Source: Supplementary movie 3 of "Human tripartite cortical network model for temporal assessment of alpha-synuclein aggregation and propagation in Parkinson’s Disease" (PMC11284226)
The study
The authors grow cortical neurons derived from human induced pluripotent stem cells, expose some cultures to preformed alpha-synuclein fibrils and others to PBS vehicle, and follow structure and function for 13 days.

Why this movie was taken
It illustrates how calcium was measured in conventional cultures. Cells are loaded with Fluo-4 (grey, brighter when calcium rises) and imaged by widefield fluorescence. Yellow outlines mark regions automatically detected as neurons, found in one frame and kept fixed; the red circle marks the region whose trace is plotted in the paper. Single panel. Recordings in the study last one minute with 0.28 s between images; this file has 73 frames and no printed clock, so its own frame interval is uncertain. The scale bar is probably 100 µm, as in the matching figure. The text does not say whether this culture received fibrils or vehicle, or its day after treatment.

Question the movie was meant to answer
Does the calcium signal change over time in the individual outlined neurons, and if so where, when and how?

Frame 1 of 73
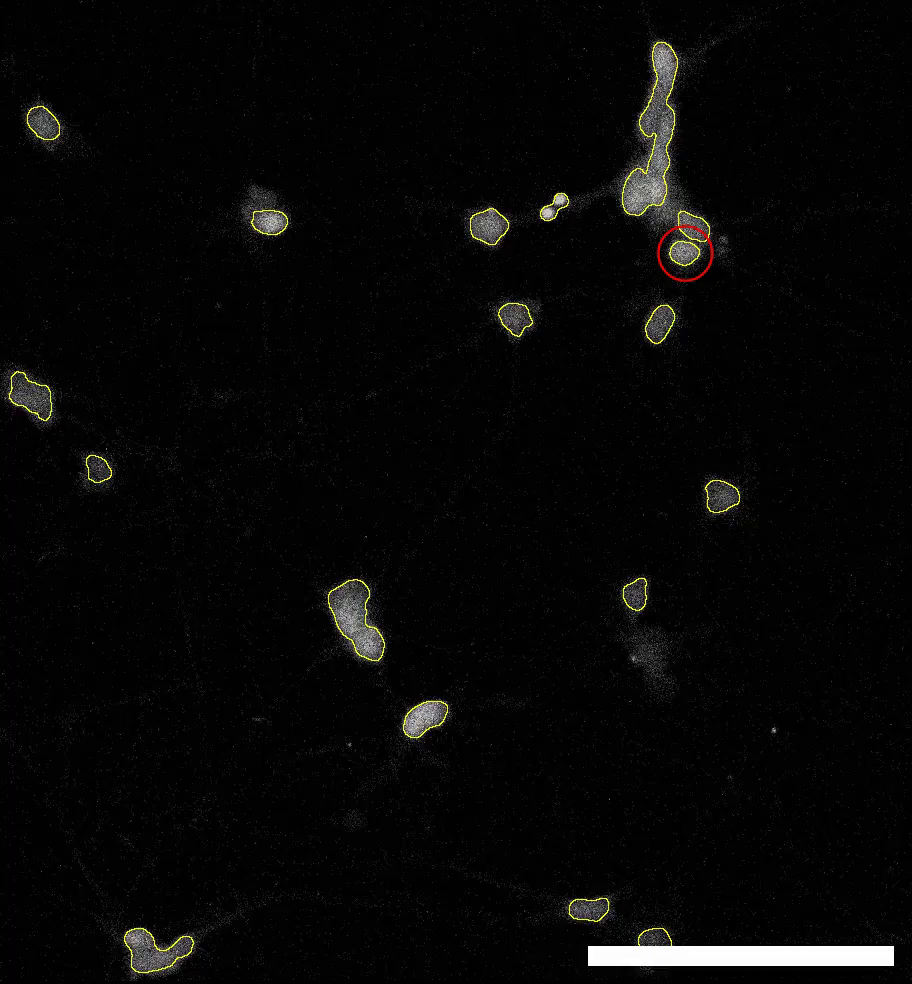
These are human cortical neurons grown from induced pluripotent stem cells, sparsely plated and linked by thin neurites that show only as faint threads between somata. In neurons generally, firing opens voltage-gated calcium channels, and glutamate receptors and the endoplasmic reticulum can add more calcium. Pumps and exchangers then clear it over a second or more, so a burst of spikes appears in Fluo-4 as a fast rise and slower decay across the soma. The recording asks which outlined neurons do this spontaneously, and whether they do it together. In the wider study, such traces test whether alpha-synuclein fibrils disturb network activity, but this culture's treatment is not stated.

At this moment the somata hold unequal but mostly modest signal. The elongated outlined body, its oval neighbour and the cluster above the circled neuron are brighter than most isolated cells, and the circled neuron is intermediate. Fluo-4 is not ratiometric, so one frame cannot separate higher calcium from more dye or a thicker cell; each neuron must be compared with itself. The elongated outline probably encloses two touching somata and the cluster several, so their traces may mix cells. The tiny bright paired spots are too small for healthy somata and may be neurite swellings or cell fragments.

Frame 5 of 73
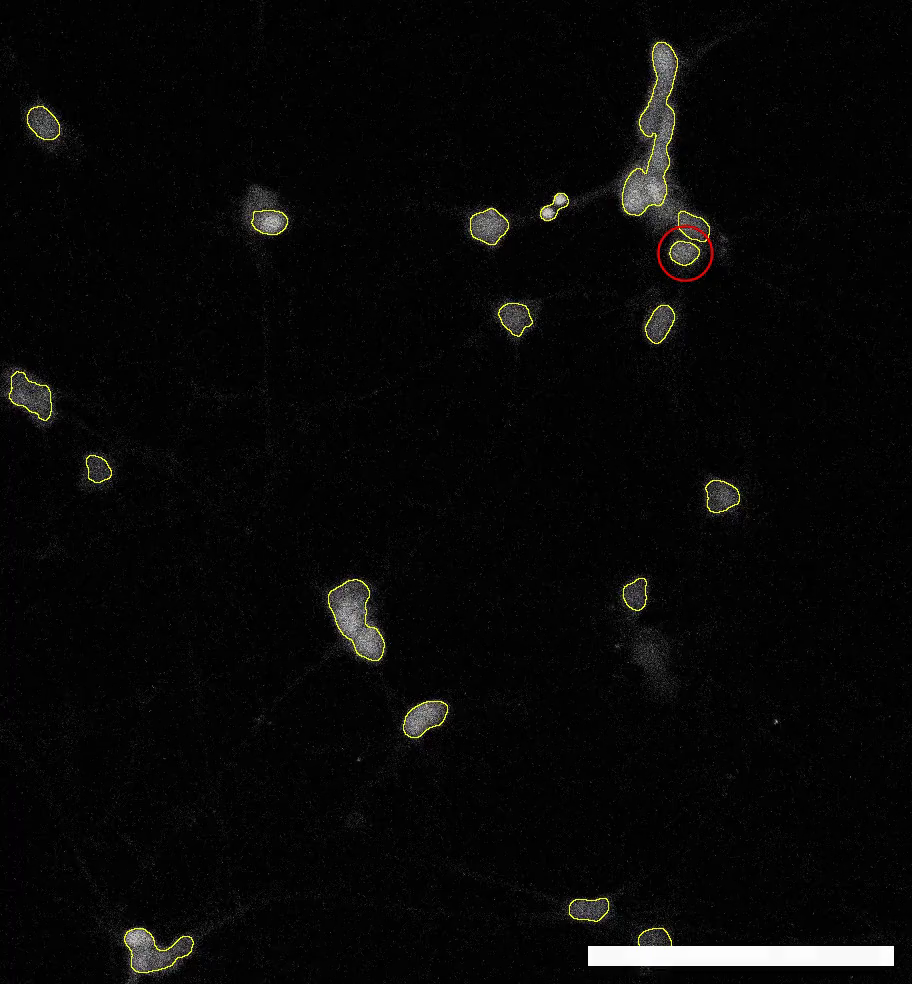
Two outlined neurons are clearing calcium as the recording opens, and none starts a new transient over these five frames. The oval neuron beside the elongated pair loses about a fifth of its signal, and the circled neuron, brightest at frame 2, loses a similar share. The outlined cell touching the circled neuron also fades somewhat. Both somata of the pair and most isolated cells hold their levels, so bleaching, a lamp change or a general focus shift fits poorly. These falls are most simply the tails of transients that began before or at the start of the recording, with pumps and exchangers returning calcium toward rest.

The lack of a shared rise means no network-wide burst happens here, though small subthreshold signals or single spikes could be missed at this noise level. The bright point at the edge of the blurred, unoutlined cell moves away from the soma, so it is probably a loose particle, not a local calcium release site.

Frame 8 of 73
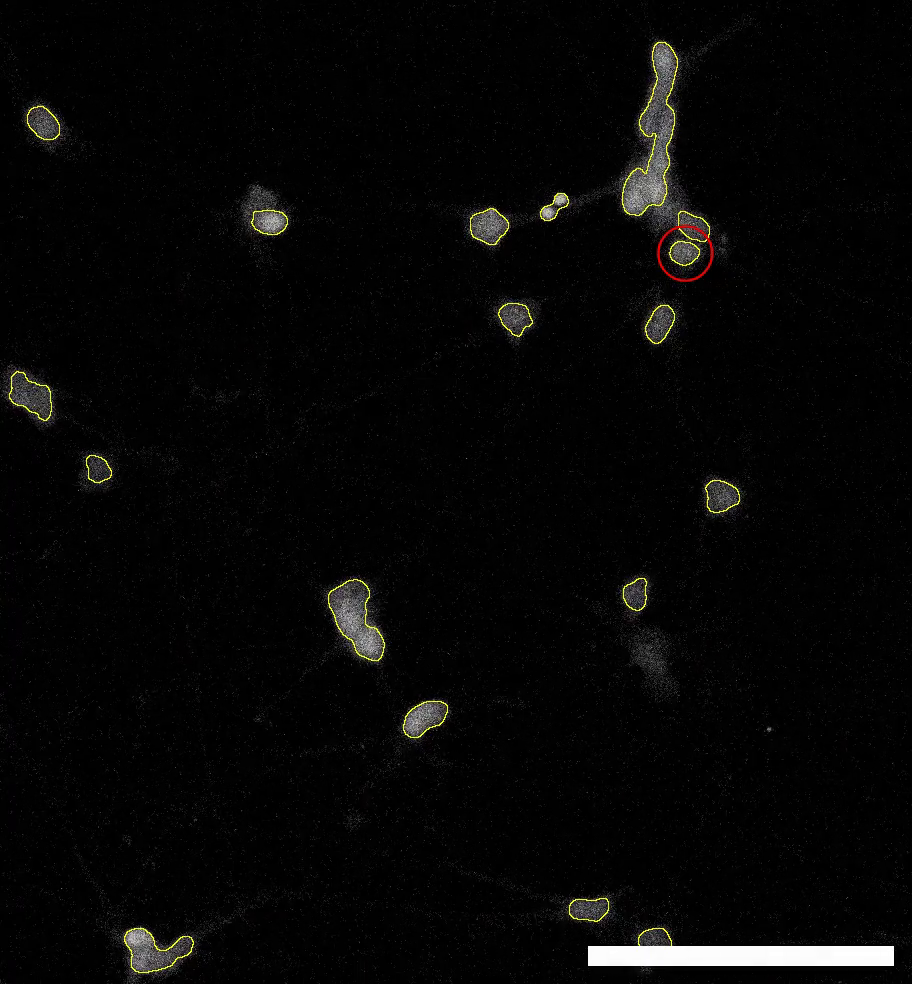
The circled neuron finishes clearing its early calcium and rests, while the oval neuron beside the touching pair ends its fall and starts to take calcium in again. The oval soma keeps dimming to frame 7, about 30% below its starting level, and turns upward at frame 8; one frame cannot yet show how far this rise will go. The outlined cell touching the circled neuron is also still fading slightly, and the pair and cluster vary little beyond flicker. Most other cells probably have calcium entry and removal close to balance. That does not mean they are electrically silent, since an isolated spike may add too little calcium to stand out from the noise.

The tiny paired spots lie along a faint neurite running from the cluster toward the polygonal neuron. This favours neurite swellings over free cell fragments, though debris stuck to the neurite would look the same. Their outlined traces therefore probably do not report separate neurons, and the neurite's course alone does not show that the two ends are synaptically connected.

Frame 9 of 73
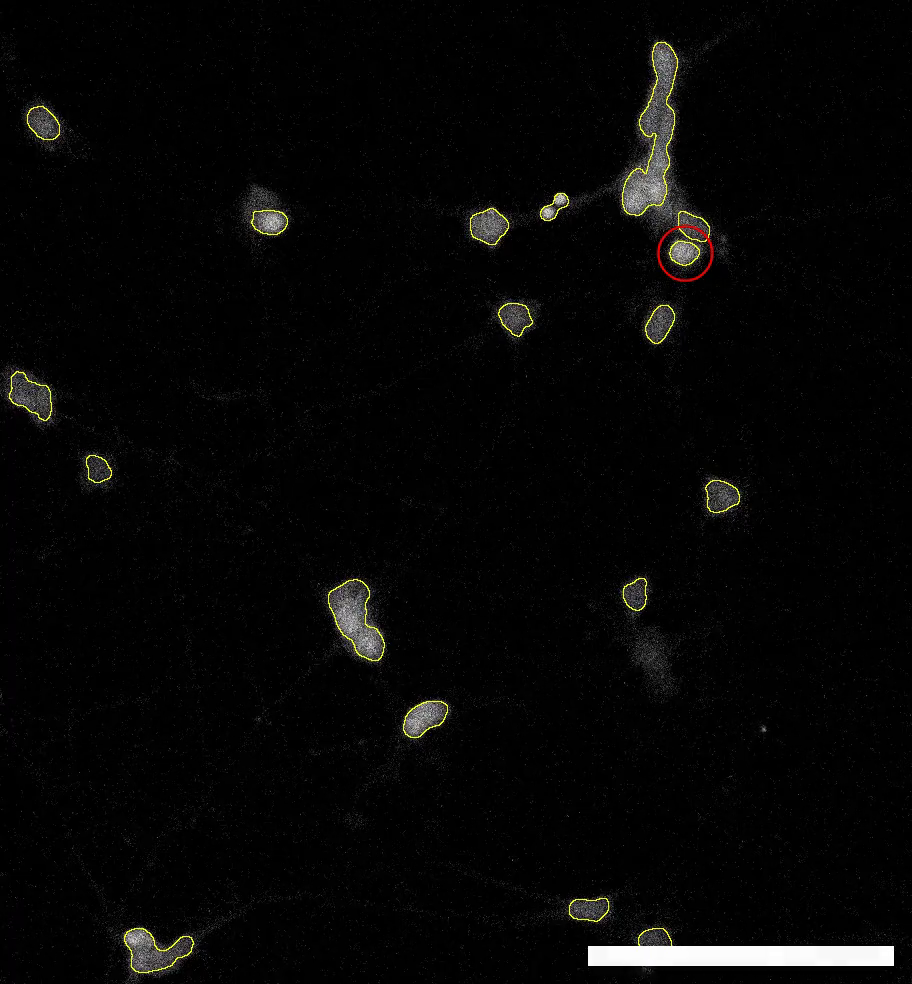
The circled neuron begins a clear calcium transient. Its soma brightens by about half within a single frame interval, while the outlined cell touching it and the oval cell below stay near their earlier levels. A lamp flicker or focus shift would brighten these neighbours too, so the rise most likely reflects calcium entering this one cell. The abrupt onset fits a short burst of spikes opening voltage-gated calcium channels, probably helped by glutamate receptors or store release, although Fluo-4 cannot separate these sources.

The oval neuron beside the touching pair goes on brightening more gradually, so a second neuron is taking in calcium at the same time. The touching pair changes no more than the frame-to-frame flicker. A shared input to the circled and oval neurons is possible, but the oval one started a frame earlier and rises more slowly, and there is no network-wide burst.

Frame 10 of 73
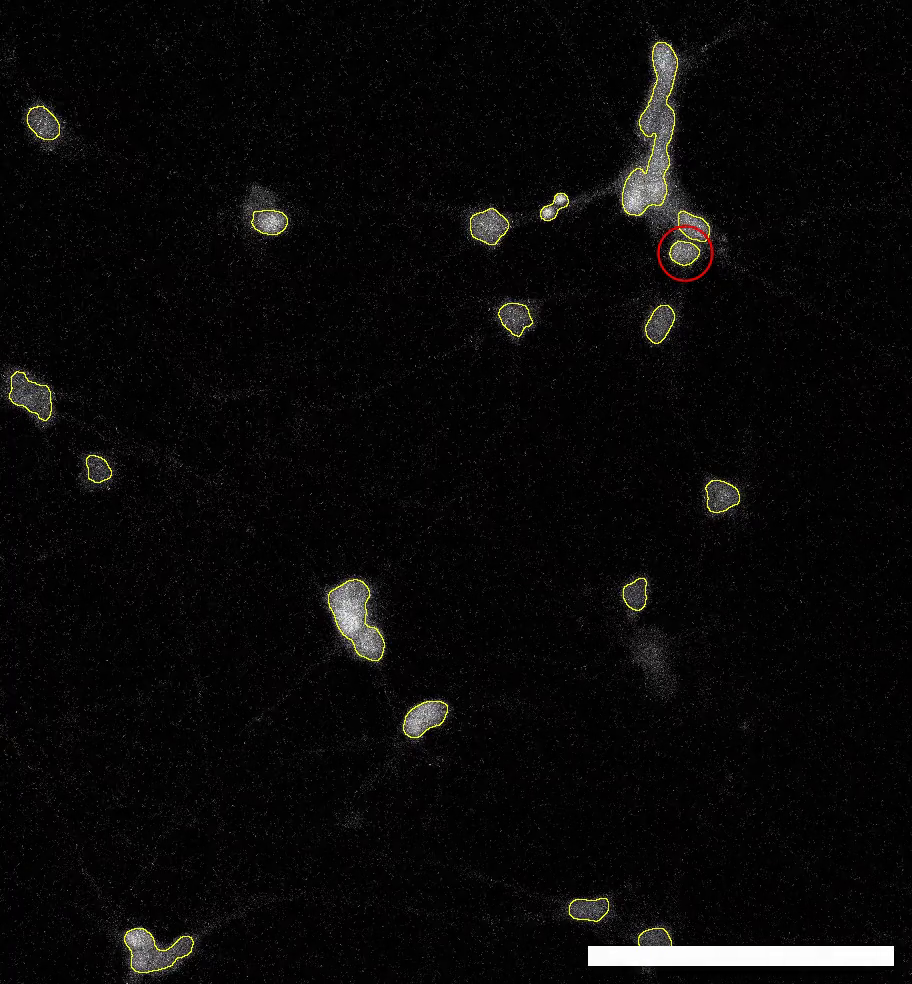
Calcium now rises sharply in two more neurons as the circled one starts to clear. The upper soma of the touching pair and the outlined cell touching the circled neuron each brighten by about half in a single interval, and the oval neuron beside the pair reaches the top of its slower rise. The leftmost lobe at the cluster's lower end also brightens. The circled soma has already lost nearly half of its gain, which fits ordinary pumping and exchange more easily if this file skips images, as 73 frames spanning a minute would imply (about 0.8 s each).

The background is grainier and brighter in this frame, but that lifts quiet cells by only about 5%; the lower soma of the pair gains no more than this. The pair therefore holds two separate neurons under one outline, whose averaged trace blunts the upper cell's rise. Several neurons have taken in calcium within about three frames, which could reflect weak shared or relayed synaptic input. Most other outlined cells do not join, so it is not a network-wide burst, and the order alone does not show which cell drives another.

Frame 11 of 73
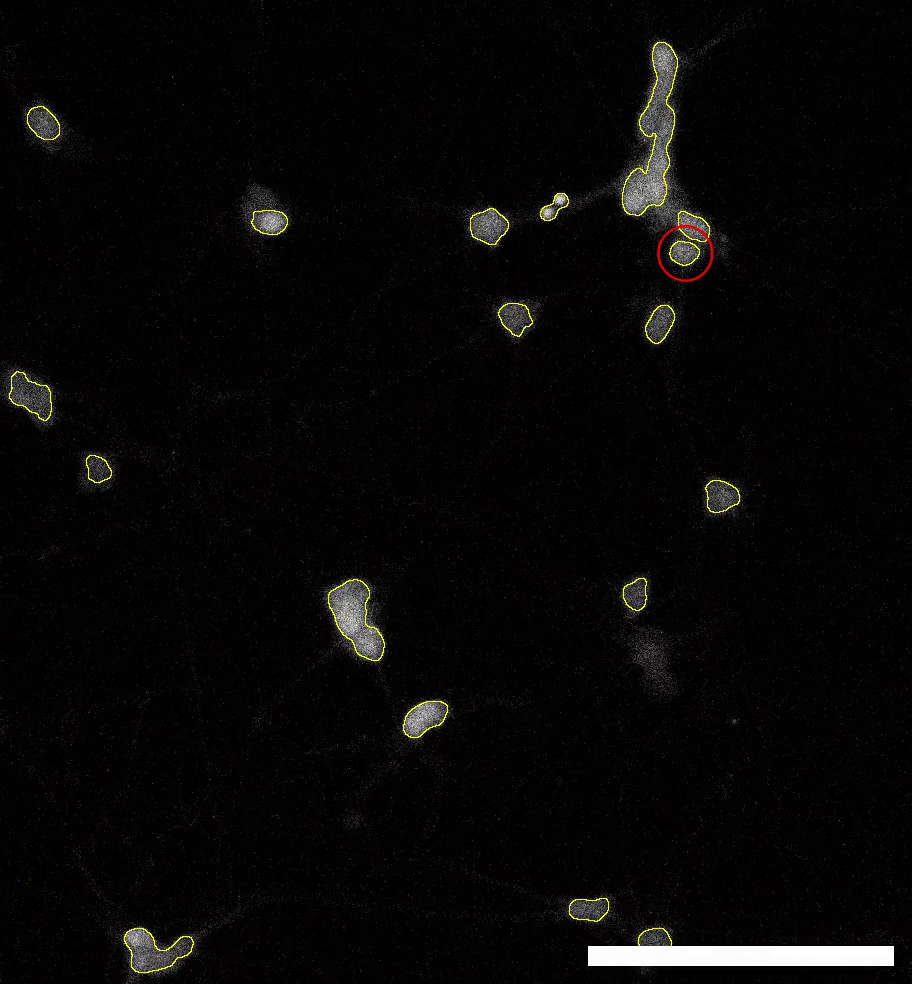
The neurons that have just been active are now clearing calcium. The upper soma of the touching pair loses about half of its sudden gain, the outlined cell touching the circled neuron falls more slowly, and the circled neuron continues down to about a quarter of its own gain. The oval neuron beside the pair falls only slightly. These different rates, each spread over more than one frame, are what pumps and exchangers would produce after separate calcium loads.

The background lift of the last frame has gone, yet the upper soma and the touching cell remain well above their levels before they rose. Flicker therefore cannot explain their gains. The lower soma of the pair stays steady beside its falling partner, again as expected of two cells with separate calcium control. No outlined neuron starts a new transient here.

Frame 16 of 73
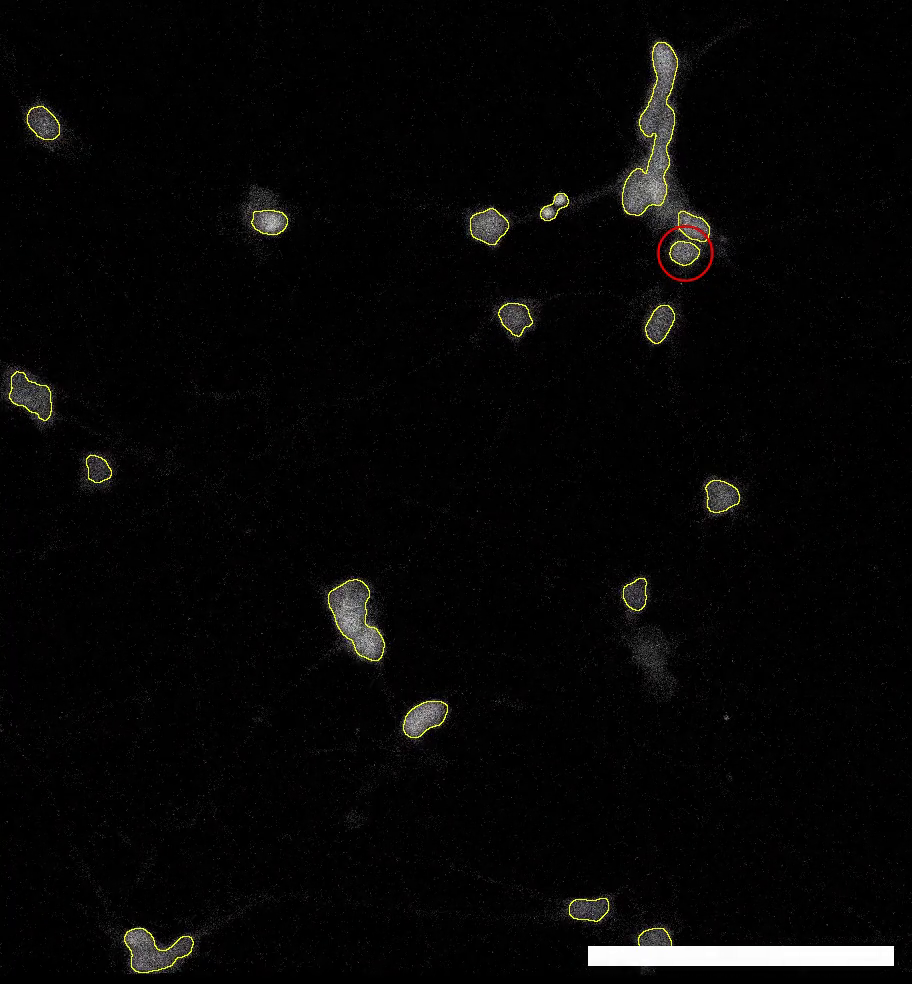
The circled neuron fires again, then returns toward its resting calcium level. Its soma brightens at frame 12, stays partly raised at 13, and fades to near rest by 16. The outlined cell touching it and the oval cell below do not rise at frame 12, so a lamp or focus change is unlikely. The fast rise and slower fall fit a brief burst of calcium entry, followed by clearance through pumps and exchangers. Two rises three frames apart hint at repeated firing, but are too few to show a rhythm.

The outlined cell touching it makes a smaller second rise of its own at frame 14 and then starts to clear. The upper soma of the pair goes on clearing until it is near its starting level. The oval neuron beside the pair clears its slower transient by 15 and turns upward again at 16, so it too is repeatedly taking in calcium. The cluster's leftmost lower lobe dims as well. Activity is thus spread over several neurons, each on its own schedule, although weak synaptic input could still contribute.

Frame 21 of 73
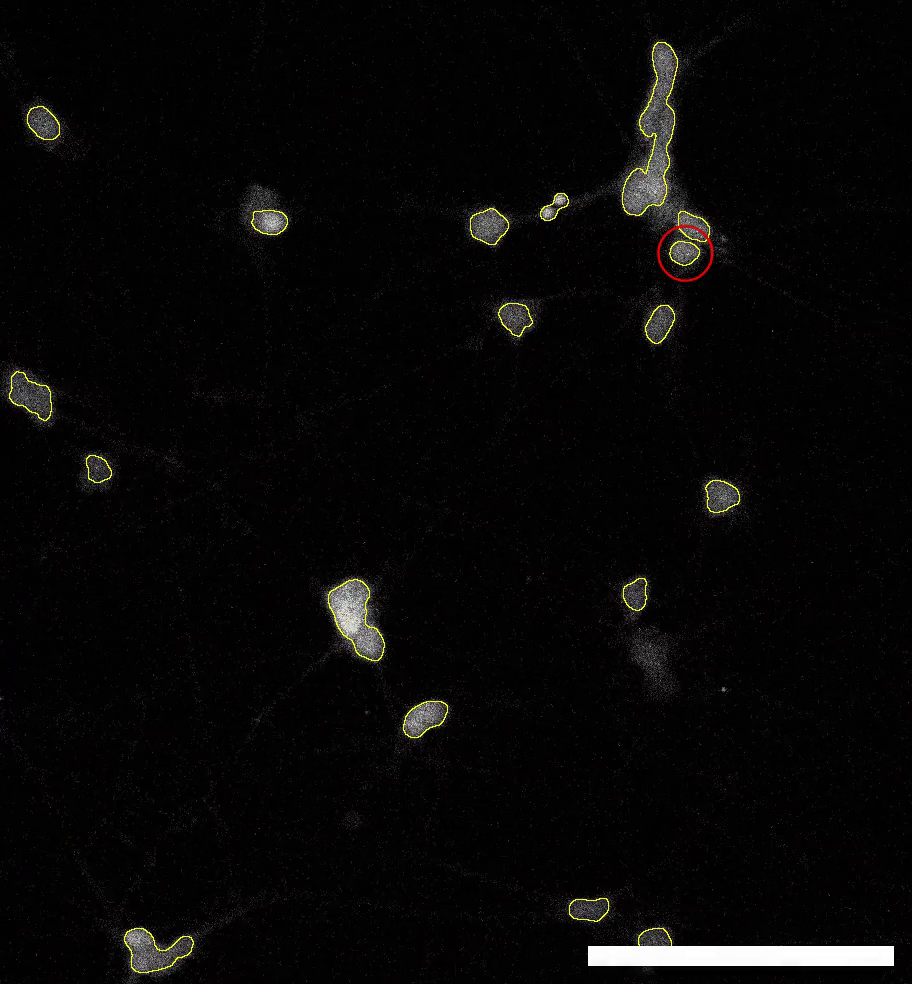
The upper soma of the touching pair fires a second calcium transient, and the circled neuron rises with it in the same frame, 18. Both were near rest one frame earlier. The circled neuron then falls back over the next few frames, while the upper soma dips only partly and is strongly bright again at frame 21. Calcium entry there is probably renewed by further spikes before pumps and exchangers finish clearing it.

The lower soma does not share the rise, and the outlined cell touching the circled neuron is still fading at 18, so a lamp change is unlikely. That touching cell begins to brighten again at 21, as the upper soma takes its second step. The oval neuron beside the pair peaks around 19 and then clears, as a separate, slower event. The matched onset at 18 suggests shared synaptic input to the circled neuron and upper soma, but one coincidence could be chance, and the sampling is too coarse to show which cell led.

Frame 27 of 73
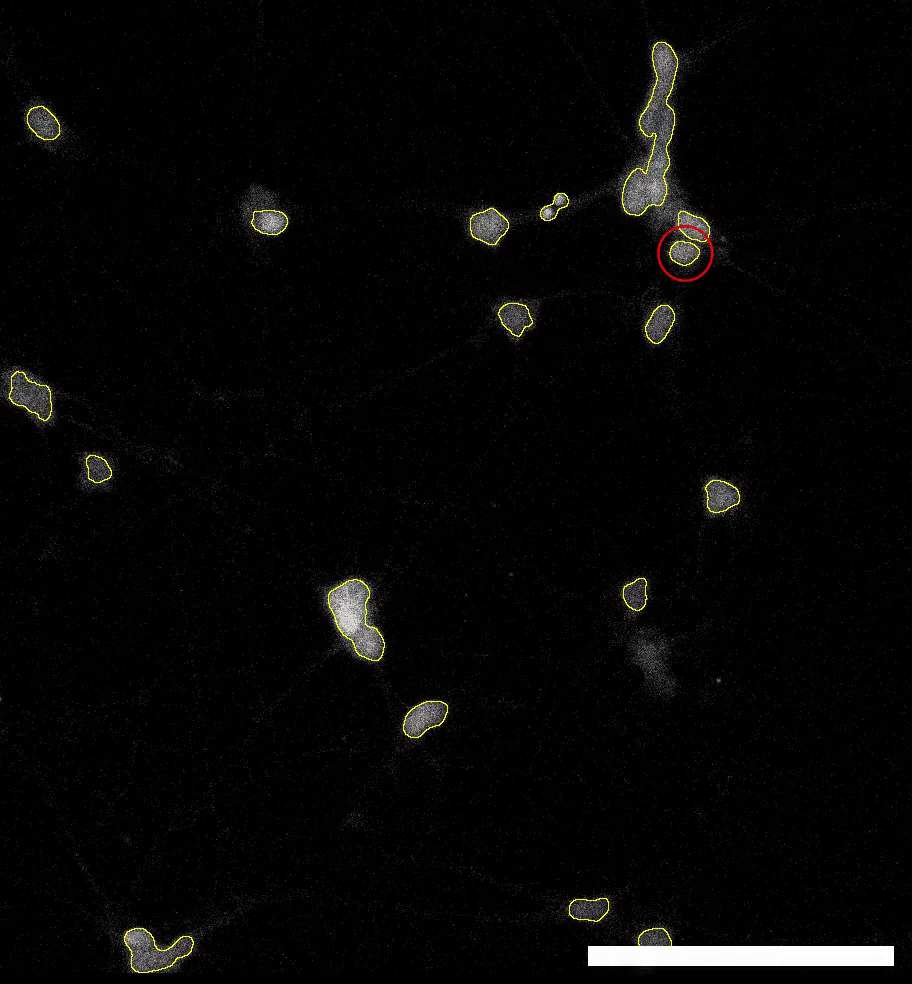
The circled neuron fires again, its fourth apparent transient: calcium jumps at frame 24, stays high at 25, and is mostly cleared by 26. The two-frame plateau suggests a longer burst, or a second one before pumps and exchangers could clear the first. The oval cell below stays nearly flat. The outlined cell touching it is not silent: it climbs over frames 21 to 23, before the circled neuron fires, then eases and rises again at 27. The circled onsets, near frames 9, 12, 18 and 24, show repeated firing but not a fixed rhythm.

The polygonal neuron also brightens by roughly a seventh over frames 24 and 25 and holds most of that gain, a small transient of its own. The upper soma of the touching pair clears gradually over 22 to 24, then brightens again at 25 and stays raised at 27, while the lower soma changes little. Three neurons thus take in calcium within about two frames. Shared input is possible, but the upper soma's rise at 21 had no partner in the circled neuron, so independent firing with occasional overlap fits as well.

